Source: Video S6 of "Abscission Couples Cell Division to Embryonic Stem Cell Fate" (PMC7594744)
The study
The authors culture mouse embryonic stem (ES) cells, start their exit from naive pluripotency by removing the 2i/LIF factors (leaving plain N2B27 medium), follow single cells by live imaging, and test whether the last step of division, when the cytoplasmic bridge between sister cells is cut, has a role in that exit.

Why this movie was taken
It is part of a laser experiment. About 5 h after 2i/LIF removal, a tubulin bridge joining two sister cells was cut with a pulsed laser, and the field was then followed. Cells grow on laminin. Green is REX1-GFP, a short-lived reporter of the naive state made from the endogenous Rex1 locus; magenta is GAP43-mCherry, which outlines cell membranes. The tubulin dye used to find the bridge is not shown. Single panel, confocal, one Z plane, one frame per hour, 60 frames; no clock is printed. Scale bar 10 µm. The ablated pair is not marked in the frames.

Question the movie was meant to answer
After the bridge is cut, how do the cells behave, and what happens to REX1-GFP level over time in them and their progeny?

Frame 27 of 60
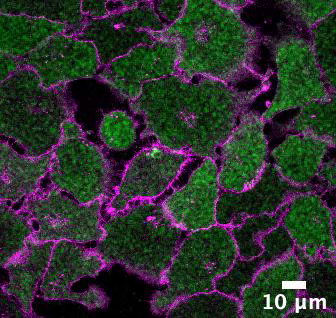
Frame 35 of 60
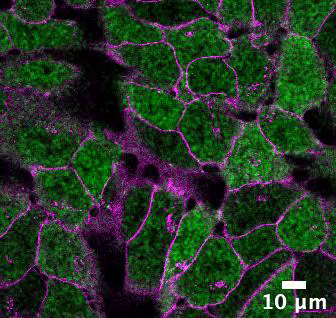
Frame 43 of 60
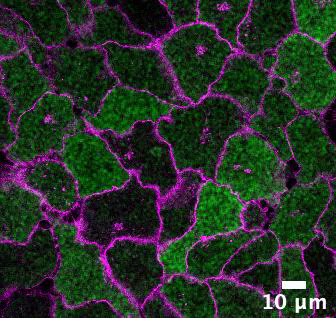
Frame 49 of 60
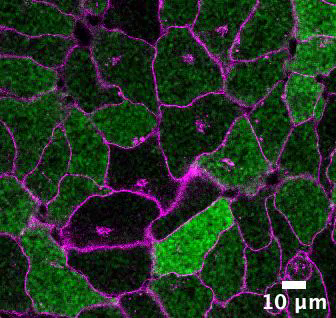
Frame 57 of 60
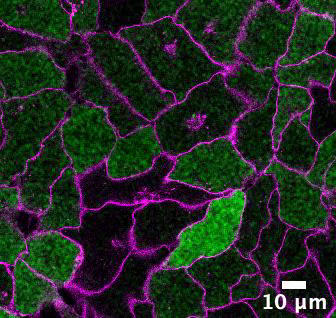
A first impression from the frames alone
Probable sisters diverge strongly in REX1-GFP while still neighbours. Seen: both cells start with similar, high REX1-GFP after the likely division at frames 25-26. From about frame 43 the lower cell gains signal and becomes by far the brightest in the field. The upper one, still touching its tip in the same plane, stays much nearer a typical level. Elsewhere in this movie sisters fall roughly together, so this pair is the exception. Inference: the pair may have split in fate after division, with Rex1 retained or raised in one sister only. Alternatively, the bright cell became thicker, or inherited something (for example the midbody remnant) that its sister did not. This is the kind of sister difference the study's abscission question makes interesting, and it arises in a pair that is not obviously the cut pair.

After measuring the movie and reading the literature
Touching sister stem cells end with unequal Rex1 signal
In one pair of sister mouse stem cells, a pluripotency reporter read the same in both for about three hours after division and then came to read about twice as high in one as in its touching sister, although a change in cell shape could explain some or all of this.

The test that would decide this, GFP integrated over cell volume against a constitutive reference, cannot be run on a single-plane movie. A calibration that could be run counts against a firm reading: a second cell rounding for mitosis doubles its apparent REX1-GFP, from about 1.0 to 1.99 times field, within two frames. Cell shape alone can move this readout two-fold.

What is seen is solid for one pair. The bright mother is round in frames 24-25 and becomes two equally bright cells in frame 26; tracking of the upper daughter is secured by a continuous membrane. Their ratio is 0.99 and 1.01 in the first two six-frame blocks, then 1.24, 1.52, 1.81, 1.93 and 2.12. From frame 44 all 17 frames exceed 1.38 by either measure; before that, disks are noisy (0.66-1.28, and 1.04 at frame 42), so the onset lies between frames 38 and 44. The bright cell climbs mostly in frames 43-49 and is then flat; later growth of the ratio is the sister's decline. That sister follows the field at about 1.6-1.7 times its median, so she is not 'typical' and has not exited.

Frames are about 15 min apart, since Fig 7F at 1 h steps matches frames 1, 5, 9...53. Onset is thus about 3-4.5 h after division.

I favour a real difference in reporter concentration (about 50%): the bright cell stays spread, at about 3300 px in frames 48-60, rather than rounding, and the difference lasts. Geometry is a serious rival (about 35%). The mother when round already read 124, close to the later plateau of about 134. Cause is untested, and a split in fate is not shown.

One of three pairs compared in this movie behaves so. The comparisons are weak: one apparent pair ranges 0.84-1.38, and the orange/tan pair differed 1.6-1.7-fold at frames 37-45 before both faded. Of two other movies opened, neither could test it.

The pair is not the cut one in Fig 7F and is neither marked nor plotted. The paper itself admits two discordant sister pairs, and Fig S6B plots an ablated pair diverging, with REX1 held in the daughter keeping the midbody. Nakamura 2018 found Nanog-GFP differences between sisters in differentiation medium no smaller than between non-sisters, by their test. What is left as new is one non-ablated pair with a one-sided upward reading: an ordinary exception, with a possible but unproven rise.

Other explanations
Geometry, about 35%: B became taller or better placed in the optical section. For: the two-fold rounding effect, B's earlier narrow wedge shape, focal shift around f38-43, rise complete by f49. Against: no loss of spread area and no rounding afterwards; difference persists 17 of 17 frames.
Midbody remnant kept by B, about 10% as cause: Fig S6B plots an ablated pair in which the midbody-keeping daughter holds REX1 flat to about 20 h while its sister falls early. Untestable here, since no midbody marker is shown; S6B shows maintenance, not a rise.
Wrong sisters or track swap, about 5%: against, checks.
Direct effect of the cut: unlikely; Fig 7F marks the grey and yellow cells, and this mother is their unmarked neighbour. A bystander effect is untested.
Global gain, focus or bleaching as sole cause: rejected, because B rises while field and U fall.

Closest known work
Nearest: PMC7594744 (source, opened). Same line, medium and readout; two discordant pairs admitted, and one ablated pair plotted diverging (Fig S6B). Left as new: only this unmarked, non-ablated pair, in which one sister's reading goes up rather than being held.
PMC5833898 (opened): in differentiation medium, Nanog-GFP differences of sisters were not distinguishable from those of non-sisters (P=0.11). Differs: long-lived Nanog-GFP, LIF/BMP4 withdrawal, E-cadherin, one reading before the next division.
PMC5399622 (opened, passages): Rex1-GFPd2 heterogeneous by 25 h, exit asynchronous, half-life just under 2 h; no sister pairs in the passages read.
Strawbridge 2020: searched by title, not found in the open collection, not read. PMC3511357: abstract opening only.

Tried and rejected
Rejected: track swap in f28-35; saturation or repeated frames (8); global gain; unequal reading at division (0.99-1.01 for 12 frames); U being the authors' blue cell (34); shrinkage of B's area (41).
Withdrawn from my first version: 'B keeps rising in f48-60' (it is flat); 'split starts at f38' (now f38-44); 'geometry is a minor rival' (two-fold calibration); 'orange/tan fall together'.
Comparison pairs are weak: hand-placed single disks at sampled frames. The apparent f27-28 pair spans 0.84-1.38, ends at 1.31, and its identity at f57 is uncertain. Orange/tan differ by about 1.6-1.7x at f37-45 before both are near zero. Blue/white was not measured as a pair.
Not run: volume, cytosolic reference, midbody, fate markers.

